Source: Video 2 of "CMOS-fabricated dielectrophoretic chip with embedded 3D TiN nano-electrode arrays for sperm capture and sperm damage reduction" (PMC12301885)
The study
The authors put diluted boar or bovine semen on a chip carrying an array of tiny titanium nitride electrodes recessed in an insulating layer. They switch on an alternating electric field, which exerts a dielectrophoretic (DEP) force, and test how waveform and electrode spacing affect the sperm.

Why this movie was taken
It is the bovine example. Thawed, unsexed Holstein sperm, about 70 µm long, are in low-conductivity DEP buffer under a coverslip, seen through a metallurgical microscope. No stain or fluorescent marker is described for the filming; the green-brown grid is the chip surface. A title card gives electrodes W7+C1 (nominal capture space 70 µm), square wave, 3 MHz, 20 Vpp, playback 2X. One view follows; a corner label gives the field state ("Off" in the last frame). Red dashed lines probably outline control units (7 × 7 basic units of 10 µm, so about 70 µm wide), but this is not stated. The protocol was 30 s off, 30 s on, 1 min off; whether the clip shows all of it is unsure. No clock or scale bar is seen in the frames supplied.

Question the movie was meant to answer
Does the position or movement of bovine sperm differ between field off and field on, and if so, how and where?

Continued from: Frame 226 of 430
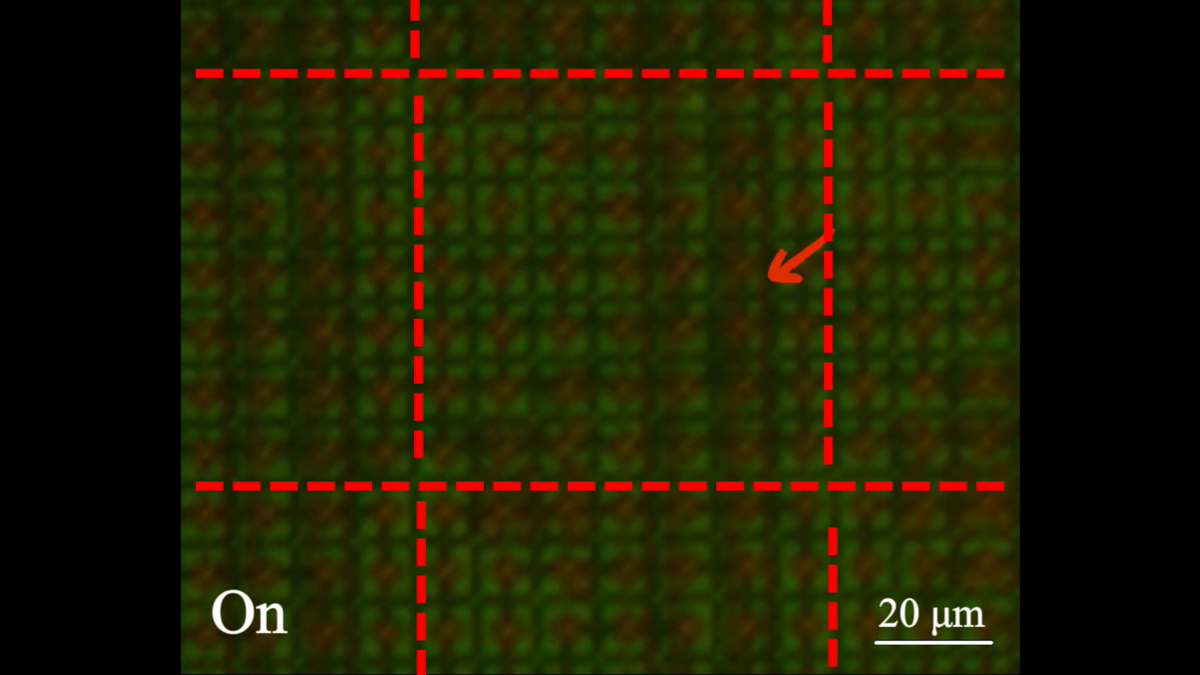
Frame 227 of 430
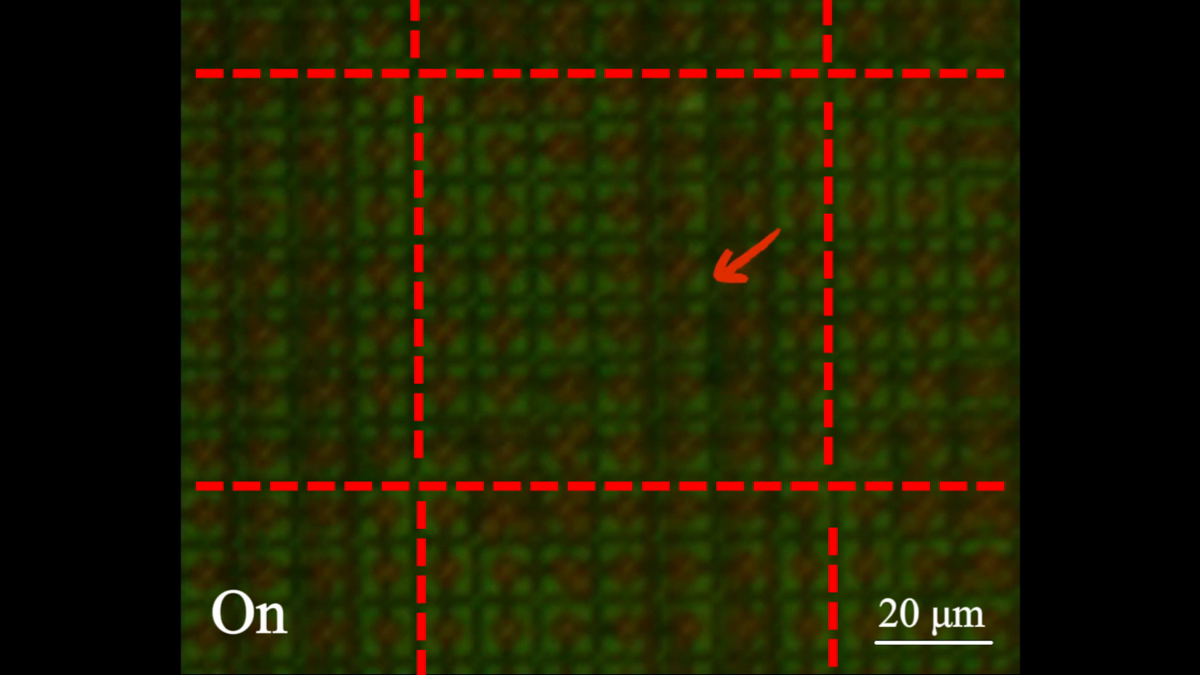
The marked sperm stays put over this single-frame step, visible as an elongated dark spot inside the central unit. The authors' arrow jumps about 9 µm inward, to roughly two basic units inside the side border, and its tip now lies about 12 µm from that spot. The arrow thus samples the cell's whereabouts rather than fixing on its head.

The cell has crossed the border and kept going, which argues against capture there. Sustained travel fits tail-driven swimming, but also a pull toward a stronger-field site within the unit. Shared fluid drift is unlikely, because the second swimmer, now flashing just inside the upper border, moves the opposite way and the dark patch in the lower half of the unit does not travel at all.

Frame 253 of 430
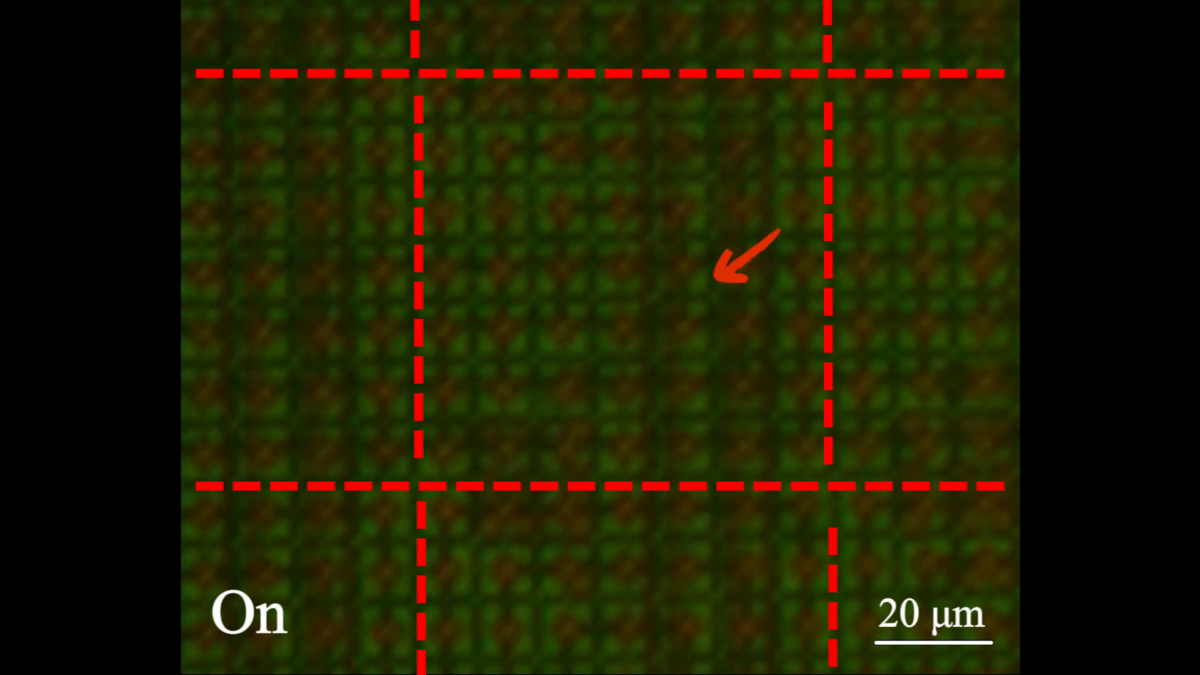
The marked sperm turns toward the upper border with the field on. Its dark spot fades near frame 231; a new dark spot then appears beside the arrow tip about 11 µm away, brightens near 238–248 and moves a few microns farther before fading. This is another switch from dark to bright as the cell changes side, consistent with a flat head that rolls once in each sideways swing.

The second swimmer, flashing just inside the unit's upper border, moves about 7 µm the opposite way before it fades near 242. Two cells thus travel in opposite directions in the same field, which neither fluid drift nor a pull to one shared site explains.

In the neighbouring unit on the far side, another dark spot stays within about 4 µm while both swimmers move, so it is probably a settled cell or a particle. The marked cell shows no lasting hold.

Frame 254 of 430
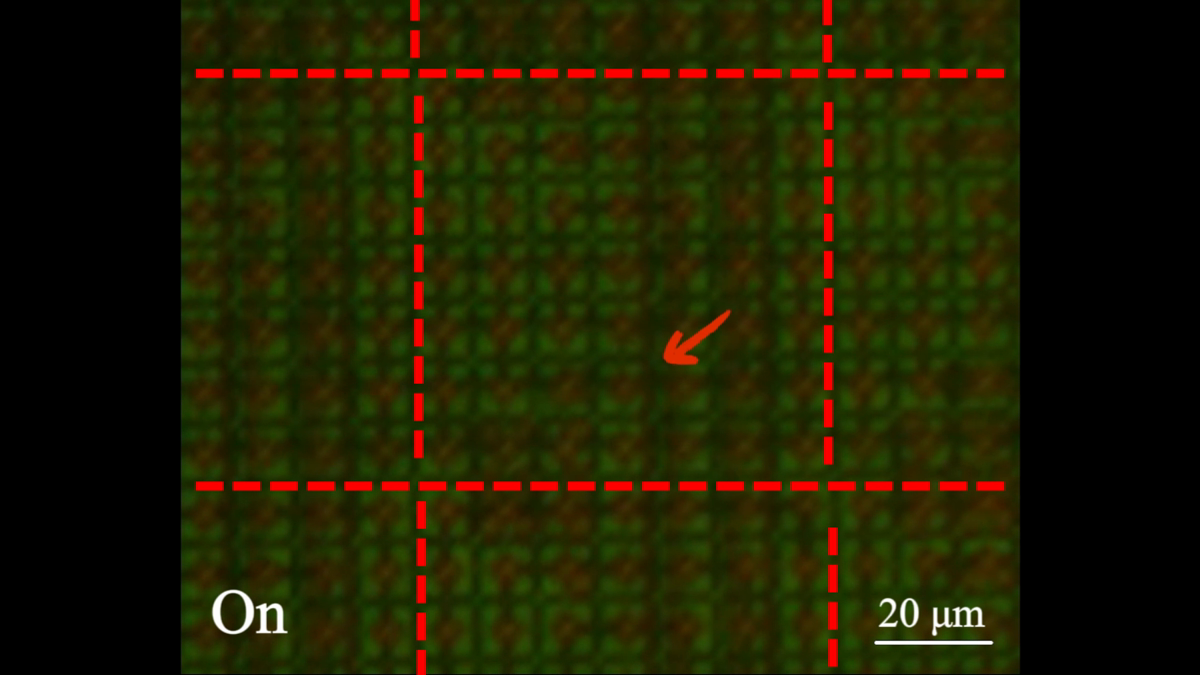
The marked sperm cannot be made out in this single-frame step; its last flash faded a few frames earlier. The authors' arrow jumps about 16 µm, mainly toward the central unit's lower border and partly farther in from the side border. If it marks the same sperm, the cell is swinging back after its excursion toward the upper border, as it did before.

The cell was not lastingly held at its last site, and the arrow remains about 16 µm from the unit's centre, on a different side, so steady attraction to the centre is not supported. A weaving swimmer crossing the unit despite the field is the simplest reading, though a pull toward a local electrode edge remains possible.

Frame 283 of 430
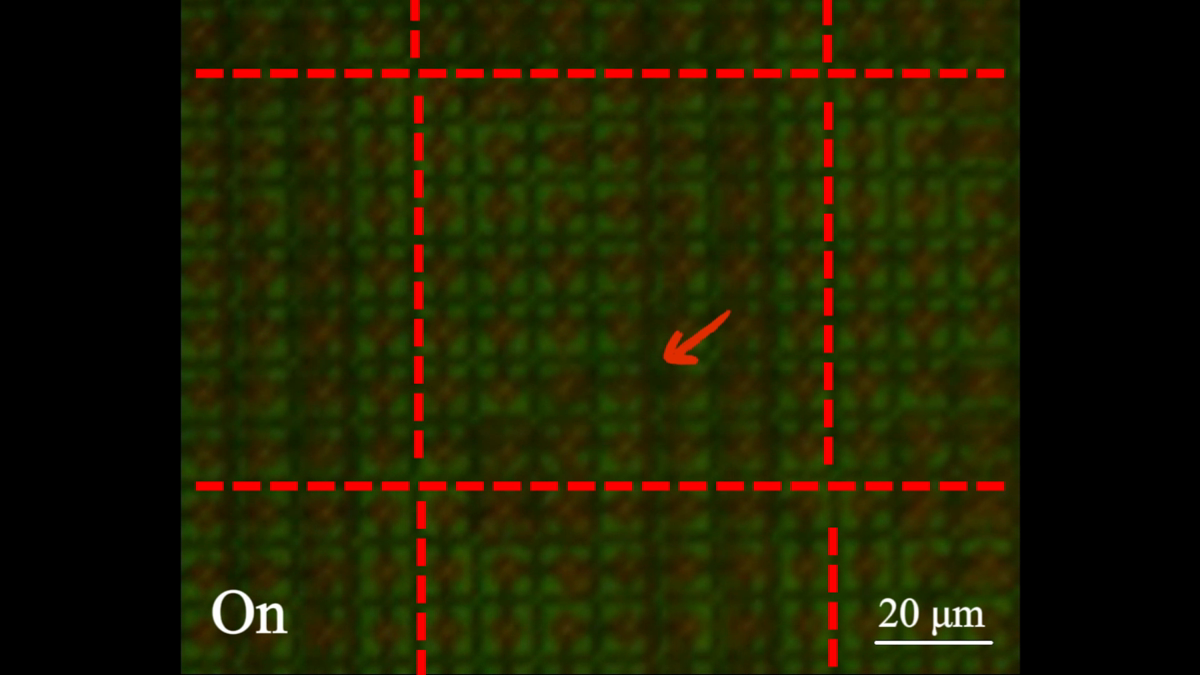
The marked sperm is clearest here, with the field on: a dark, elongated spot about 8 × 3 µm, close to the size of a bull sperm head, sits a few microns from the arrow tip from about frame 258 to 278. It is deepest near 274, then fades. It has advanced some 15–16 µm from its last flash, toward the lower border and farther into the unit.

It lingers for about 20 frames, as it has at earlier sites. A brief dielectrophoretic hold could do this, but so could slow swimming seen only while the head is suitably tilted, and comparable pauses occurred before the field.

The faint dim patch about 16 µm farther inward at the end is not the same head moving on, because both can be seen together. It is the stationary patch of the lower half of the unit, darkening again a few microns from its earlier place. The second swimmer is now a dark spot back beyond the upper border, still progressing the opposite way. No cells align with the electrodes.

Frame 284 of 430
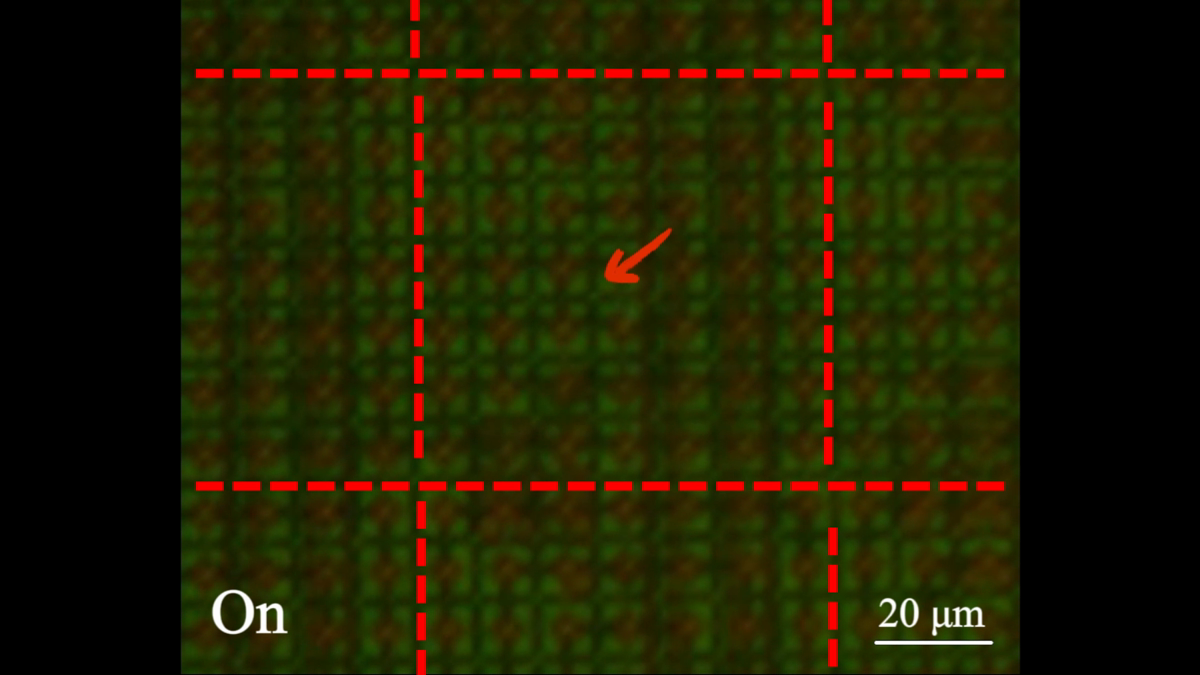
The marked sperm has probably reached the middle of the control unit with the field on. The authors' arrow jumps about 17 µm and now points within about 3 µm of the unit's centre, and a head-sized spot is just starting to brighten about 6 µm from that centre. This is the sideways swing back that the cell has made before, again with the head turning from dark to bright.

If "C1" in the electrode name means one separately driven centre electrode, which is my guess, the field would be steep around it and positive dielectrophoresis would draw an intact cell in. If the whole unit shares one voltage, its centre would be a weak-field site, and arriving there would suggest repulsion from the borders instead. A weaving swimmer could also simply be crossing. Staying here, then leaving after switch-off, would favour capture.

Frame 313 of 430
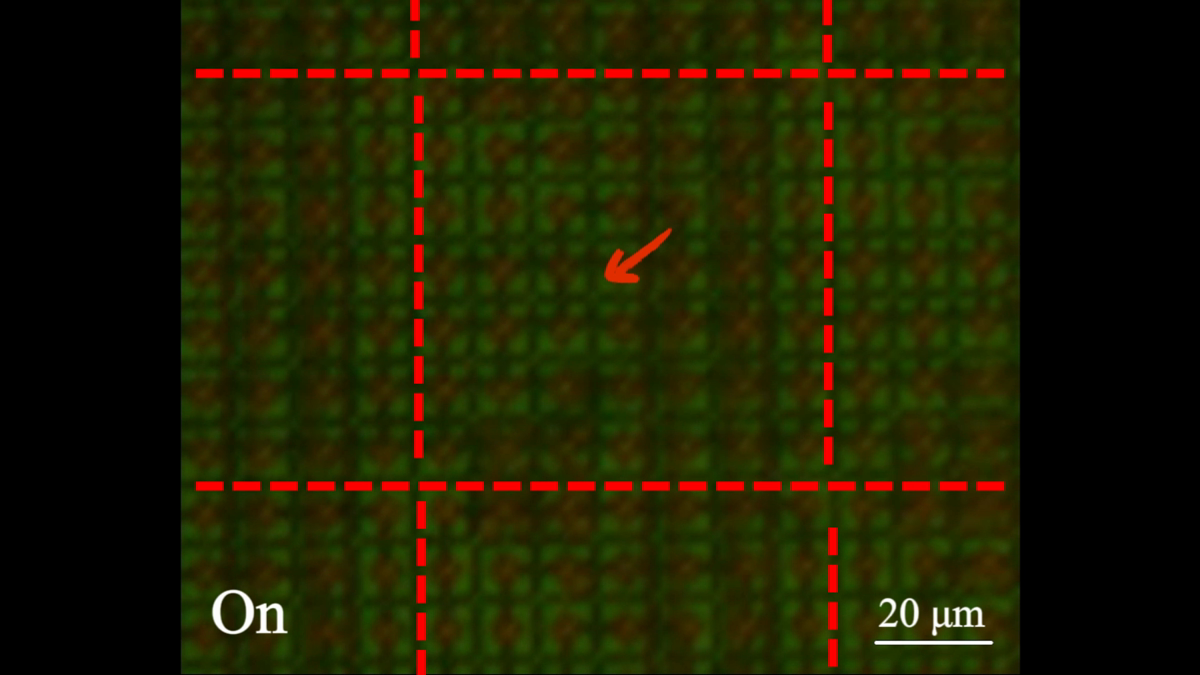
The marked sperm passes the centre of the control unit and does not stop there, although the field stays on. Its head flashes about 6 µm from the centre near frame 285 and moves some 5 µm inward by 292. It turns dark and fades by about 297, then reappears as a dark spot near 310, roughly 18 µm away toward the lower border. The arrow stays at the centre throughout, so the annotation outlasts the cell's visit.

That is a crossing, not capture. On a related titanium nitride chip, boar sperm were captured better at 3 MHz than at 100 kHz, and heads could be held while tails fluttered (PMC11473421); nothing here shows a head held in that way.

The stationary dark patch lies beside the returning cell and shifts about 4 µm toward the lower border during the interval, still without travelling. The second swimmer flashes close to the upper border near 288–298.

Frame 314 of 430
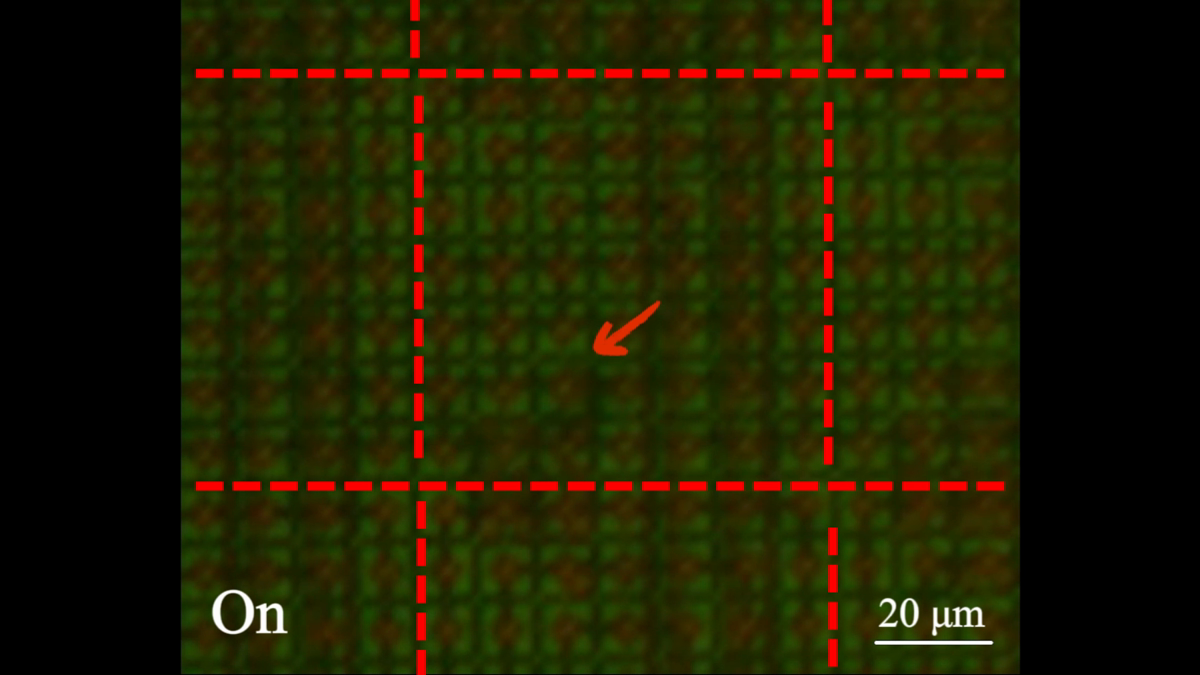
The marked sperm has already left the centre of the control unit. In this single-frame step the authors' arrow jumps about 13 µm toward the lower border, and about 8 µm beyond its tip lies a head-sized dark spot that arrived a few frames earlier. The arrow again catches up with a cell that has moved on, so the jump itself gives no speed.

Leaving the centre with the field on weakens the idea of capture there. The cell has now swung toward the lower border, away from it and back while progressing across the unit, which suits a slow, weaving swimmer better than a steady pull to one site. Attraction to successive local electrode edges remains possible. The dark, stationary patch lies only some 8 µm from the marked head at this moment, so the two could easily be confused.

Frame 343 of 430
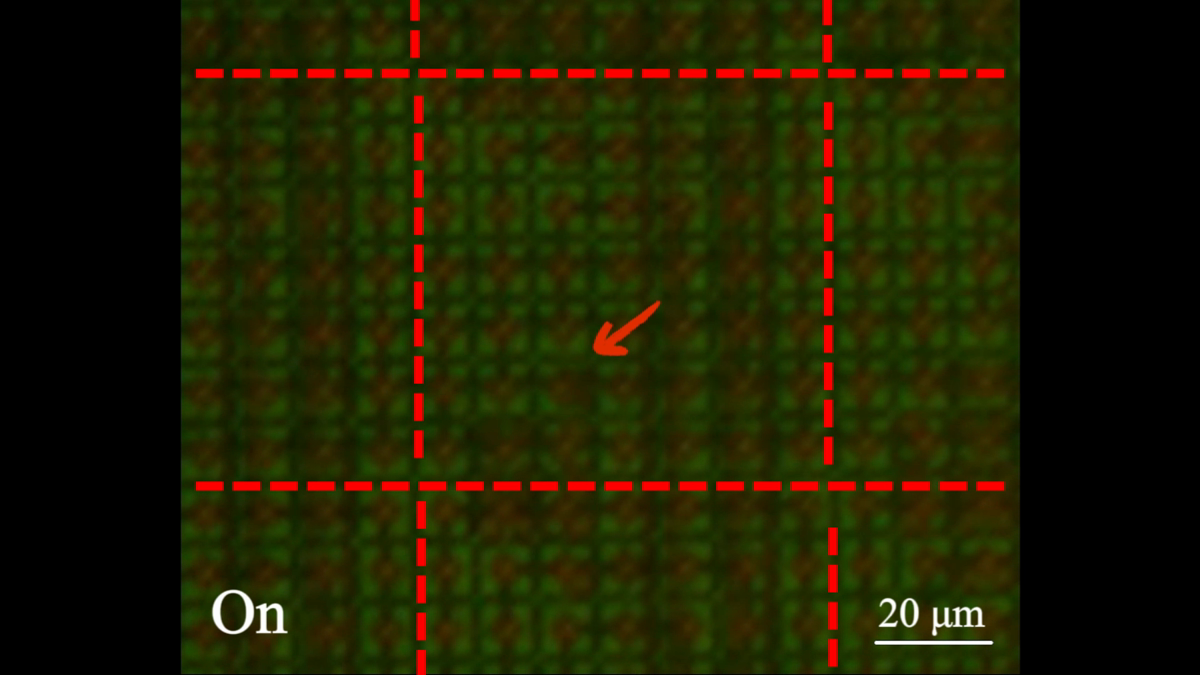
A faster sperm enters the view with the field on. From about frame 316 a dark, elongated body about 6–10 µm long crosses the unit beyond the lower border, its long axis along its path, advancing about 1 µm per frame in a nearly straight line toward the central unit. That is roughly three times the marked cell's net pace. Its steady course and alignment with its own path, rather than with the electrode rows, mark it as a progressive swimmer that the field neither stops nor visibly deflects.

The marked sperm's dark head stays near the arrow, moves back some 5–7 µm, and fades by about 332. A second dark spot appears about 15 µm from it near 326–331. The pair may be head and midpiece or tail of one cell, or two cells, so its exact course is uncertain here. The stationary patch remains nearby and grows fainter. The arrow stays put through all of this. Neither lasting capture nor gathering at electrode edges is visible.

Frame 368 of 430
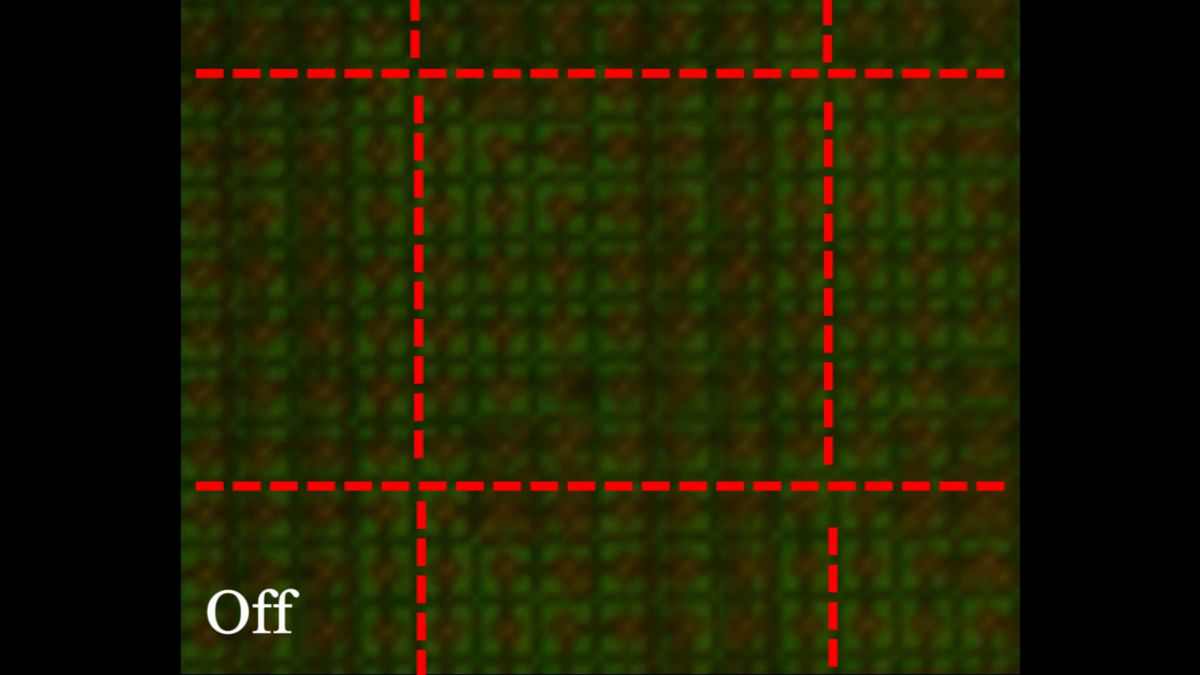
The faster sperm crosses the lower border into the central unit at about frame 355, with the field still on, and continues in a straight line without slowing at the border between units. That is a direct case of a motile cell passing a place where trapping might be expected.

The marked sperm also moves on. The arrow jumps about 9 µm toward the lower border at the start. A dark, elongated spot about 8 µm long lies some 10 µm beyond its tip near 348–355, and a dark spot then shows near 360–363 farther across the unit, about 14 µm away. The second swimmer passes along the upper border into the next unit.

The label turns to Off, and the arrow disappears, only in the last frame. The dark smudge left close to the arrow's last tip is the stationary patch that was in this part of the unit before the field came on; it is not the marked cell newly held or released. Whether the swimmers change course after switch-off is the remaining test.

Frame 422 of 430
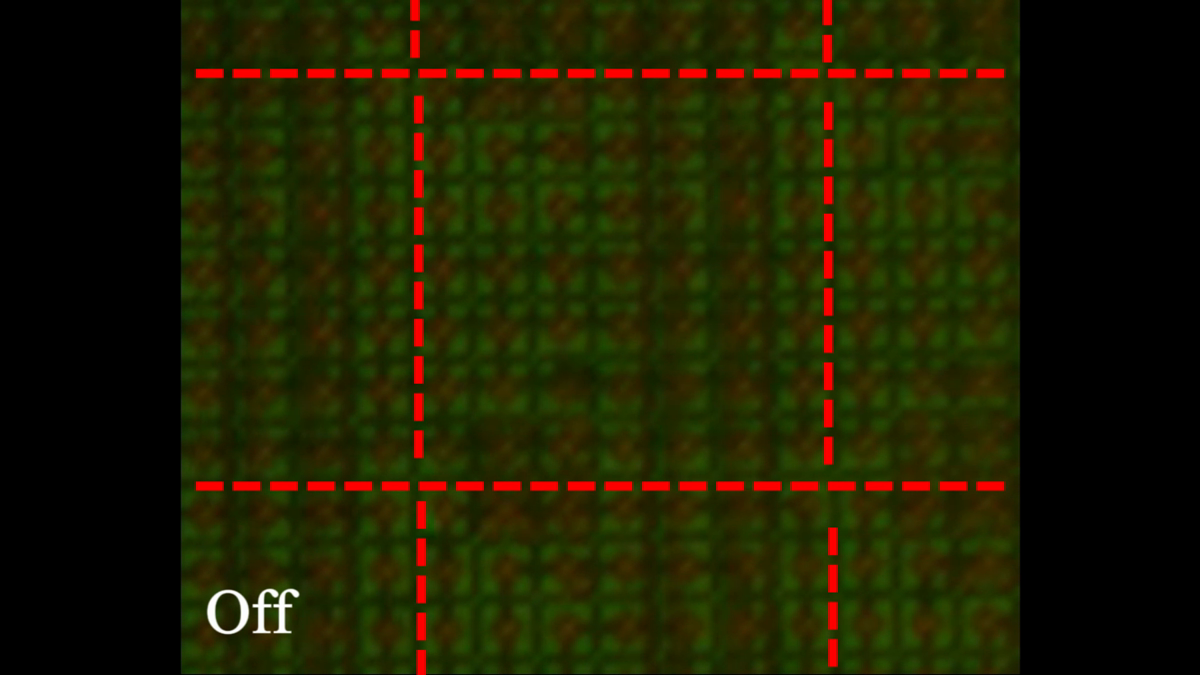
With the field off, the sperm simply keep swimming. The faster cell crosses the central unit diagonally and passes its side border near frame 406, at about 1.05 µm per frame against 1.0 with the field on, and its heading changes by only about 2°. Its tail thrust and course were therefore not measurably altered by release.

The marked sperm probably goes on too. It flashes near frame 385 low in the central unit and turns dark by 390–396 about 6 µm farther across. It then appears from about 415 beyond the lower border, some 14 µm on. Its net pace, roughly 0.4–0.5 µm per frame, is little different from its pre-field pace and perhaps above the 0.3 or so with the field on, but the sideways weave and few sightings make that comparison weak. The second swimmer also continues in the next unit.

The dark patch in the lower half of the central unit stays, wandering within about 7 µm. It was there before the field, so its rest does not show a sperm carried and dropped by dielectrophoresis. It may be an adhering or dead sperm, or a particle.

